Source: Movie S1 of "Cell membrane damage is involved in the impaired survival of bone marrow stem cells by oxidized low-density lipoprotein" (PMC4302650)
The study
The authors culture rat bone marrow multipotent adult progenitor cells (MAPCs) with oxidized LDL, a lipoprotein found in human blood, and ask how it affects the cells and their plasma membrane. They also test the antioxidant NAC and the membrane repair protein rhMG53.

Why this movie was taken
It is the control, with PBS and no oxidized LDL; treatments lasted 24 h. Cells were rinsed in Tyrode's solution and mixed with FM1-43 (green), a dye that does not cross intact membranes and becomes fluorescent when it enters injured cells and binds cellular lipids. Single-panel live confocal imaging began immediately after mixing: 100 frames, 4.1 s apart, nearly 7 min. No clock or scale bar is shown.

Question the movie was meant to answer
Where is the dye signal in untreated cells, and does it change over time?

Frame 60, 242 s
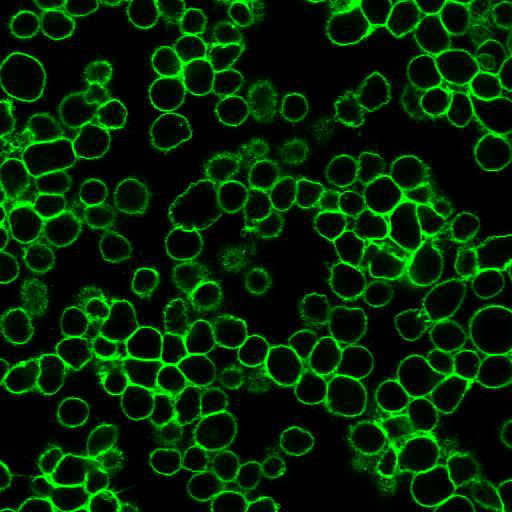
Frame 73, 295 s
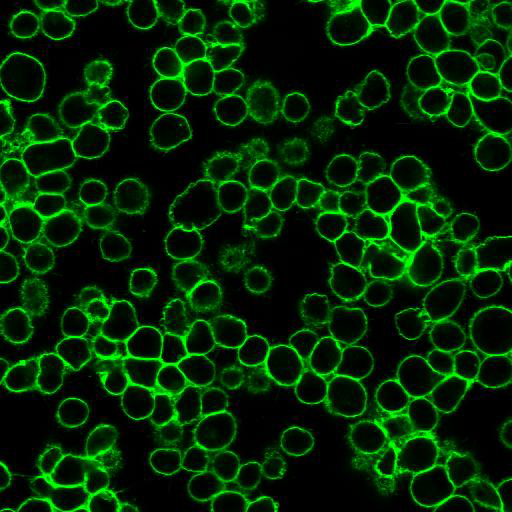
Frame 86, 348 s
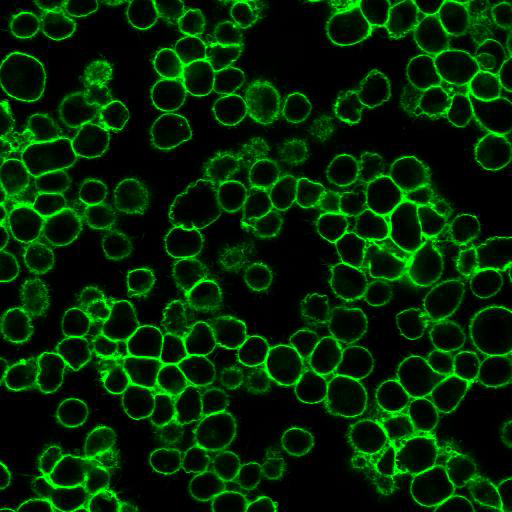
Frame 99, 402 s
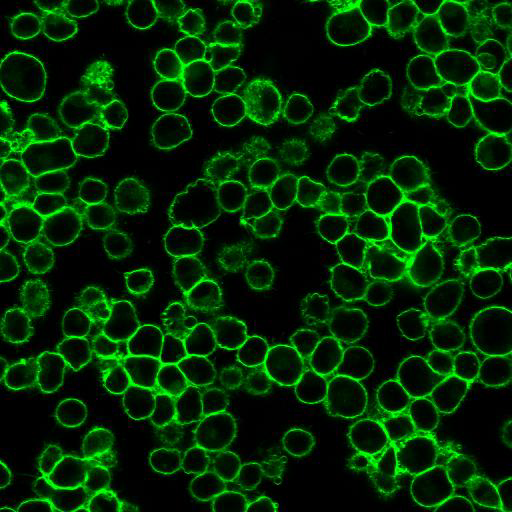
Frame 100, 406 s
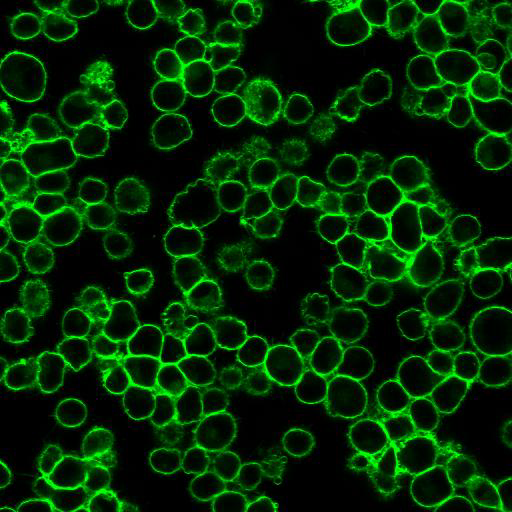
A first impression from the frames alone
An untreated cell probably takes up FM1-43 late, staining its cytoplasm beside a dark nucleus-like area. Seen: the cell is dim and grainy inside for most of the movie. From about 300 s one side fills with coarse signal, an oval area beside it stays dark, and the rim sharpens. Neighbours in the same field stay dark inside. Known: FM1-43 that gets past the bilayer stains ER, mitochondria and other internal membranes but not nucleoplasm. Inference: the barrier fails slowly after minutes in dye, and not at the moment of handling, so the control itself may carry a delayed, cell-specific leak (light dose, stress in Tyrode's, or a cell already dying). A vacuole or an oblique cut could also give the dark area.

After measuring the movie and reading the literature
Two control cells fill with injury dye late
In the one untreated control movie, which the paper says shows no dye entry, 2 of 128 tracked cells fill brightly with a membrane-injury dye after several minutes, one of them around a dark nucleus-like area; why is untested.

The control movie is meant to show that untreated bone marrow stem cells keep FM1-43 at their surface. Most do. No second dye, nuclear stain, Z-stack or unexposed field exists, so the cause of any exception cannot be tested here. What can be counted is this: 2 of 128 tracked cells in the one control movie fill brightly and late, judged by eye. Only one, the reader's oval cell, has a dark nucleus-like area.

The reader's account of its early history needs changing. The cell starts as an ordinary hollow ring. Its outline then shrinks from 23.5 to 19.5 pixels and blurs, and the interior turns grainy, which is how a section near the cap looks. From about 270-300 s its edge sharpens and it widens again. If only focus had changed, the whole interior should have gone dark. The right-hand oval does, from about 69 to 18. The left half instead climbs from 42-44 to 98 and the rim doubles. Two cap-only cells dim over the same frames. Field brightness, drift and saturation do not explain it.

Some measurements count against this. An automatic disc measure ranks the target only 28 of 128, because the disc sits on the dark oval, so its rise rests on hand-placed regions. The right neighbour also brightens, from 7 to 16, and the field by about 3%.

Treated cells are the positive control. With oxidized LDL, hollow rings fill over minutes, many around a dark round area. The second control cell fills from 47 to 151 and blebs. Dye entry is the best reading of the target, about 80%. The nucleus is inferred. Light dose, buffer stress, dye or a cell already dying all remain possible, and FM1-43 can enter through channels.

The paper says no dye entered control cells, shows hollow control cells only and plots a flat control line. The two cells are an unreported exception. They do not overturn the group contrast: in-focus medians rise from 5 to 12 in the control and from 7 to 24 with oxidized LDL, a measure that leaves out the strongly filled cells.

The nearest paper opened, PMC12338662, already shows FM1-43 flooding damaged cells while sparing the nucleus, and a small share of leaky unstimulated cells. What is left as new is the late event in this control, a caution about the assay. A light-dose series with an unexposed field and a second impermeant dye would test whether imaging contributes.

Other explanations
Cap or focus movement alone (about 10%): explains frames 25-65, not the late phase with sharp edges, a darkening oval and a brightening left side. A tilted cell with a folded cap over its left half survives.
Another cell, bleb or fold over the left half (about 7%): no separate outline seen; one plane cannot exclude it.
Vacuole rather than nucleus: untested. Similar dark areas lie in filled ox-LDL cells and FM1-43 is known to spare the nucleus, so nucleus is favoured, not shown.
Endocytosis (under 5% as the main source): would give puncta and not double the rim; may contribute to the faint rise elsewhere.
Channel entry, or lipid scrambling brightening the rim before rupture: forms of dye entry or membrane change that are not excluded.
Phototoxicity versus background death: undecidable. Only 2 of 128 fill brightly although all were scanned, which argues against a uniform light effect but not against a few sensitive cells.

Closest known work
Nearest: PMC12338662 (opened at FM1-43 and control passages): FM1-43 floods the cytoplasm of a subset of histone-damaged endothelial cells while the nucleus stays unstained; 5.5% of its unstimulated cells are PS+/PI+ at normal calcium. Same pattern, and leaky unstimulated cells are ordinary. What is left as new: only that 2 of 128 tracked cells do this, late, in a control reported as taking up no dye.
PMC4302650 (source, opened): same cells and assay, fill in ox-LDL cells; says none in controls.
PMC6933383 (opened at dye passages): follow-up, same assay, calls FM1-43 non-toxic; the passages read do not describe control uptake.
PMC1779769 (opened): FM1-43 enters neurons through mechanosensitive channels, labels cytoplasm, not nucleus.
PMC4942495 (opened): deliberate laser wound in FM1-43; internal rise marks an open lesion.
PMC1624827 (opened): FM1-43 rim signal rises on lipid scrambling after electric pulses.
PMC13696883 (opened): scrambling changes permeability to hydrophobic dyes while impermeant ones stay out; FM1-43 not in the passages read.
PMC2939899 (abstract only): photosensitizer plus light kills cells within minutes via membrane permeabilization; a lead for the light rival.

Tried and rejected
Automatic end-point count: 9 of 128 PBS, 16 of 69 ox-LDL, 19 of 87 NAC, 1 of 102 rhMG53 above 60. The gallery shows most PBS hits are caps, neighbours' rims or displaced discs, so it is not a leak rate. Taken at face value it makes PBS look worse than rhMG53.
Late-rise count (75th percentile up more than 30 from frames 59-63 to 96-100): 7 of 128 PBS, 16 of 69 ox-LDL, 14 of 87 NAC, 2 of 102 rhMG53. By eye, of the 7 PBS hits one is a bright fill (98,72) and one a faint fill (484,86); the others look like rims, shape change or caps. It misses the target (rank 28), so this count fails its own positive control for off-centre fills and cannot support a rate.
Sharp-rim filter: drops all strongly filled cells, also in ox-LDL; measures the faint rise only.
Drift, illumination change, saturation and frame jumps rejected as main causes. Matching the PBS figure crop to the movie was not possible.

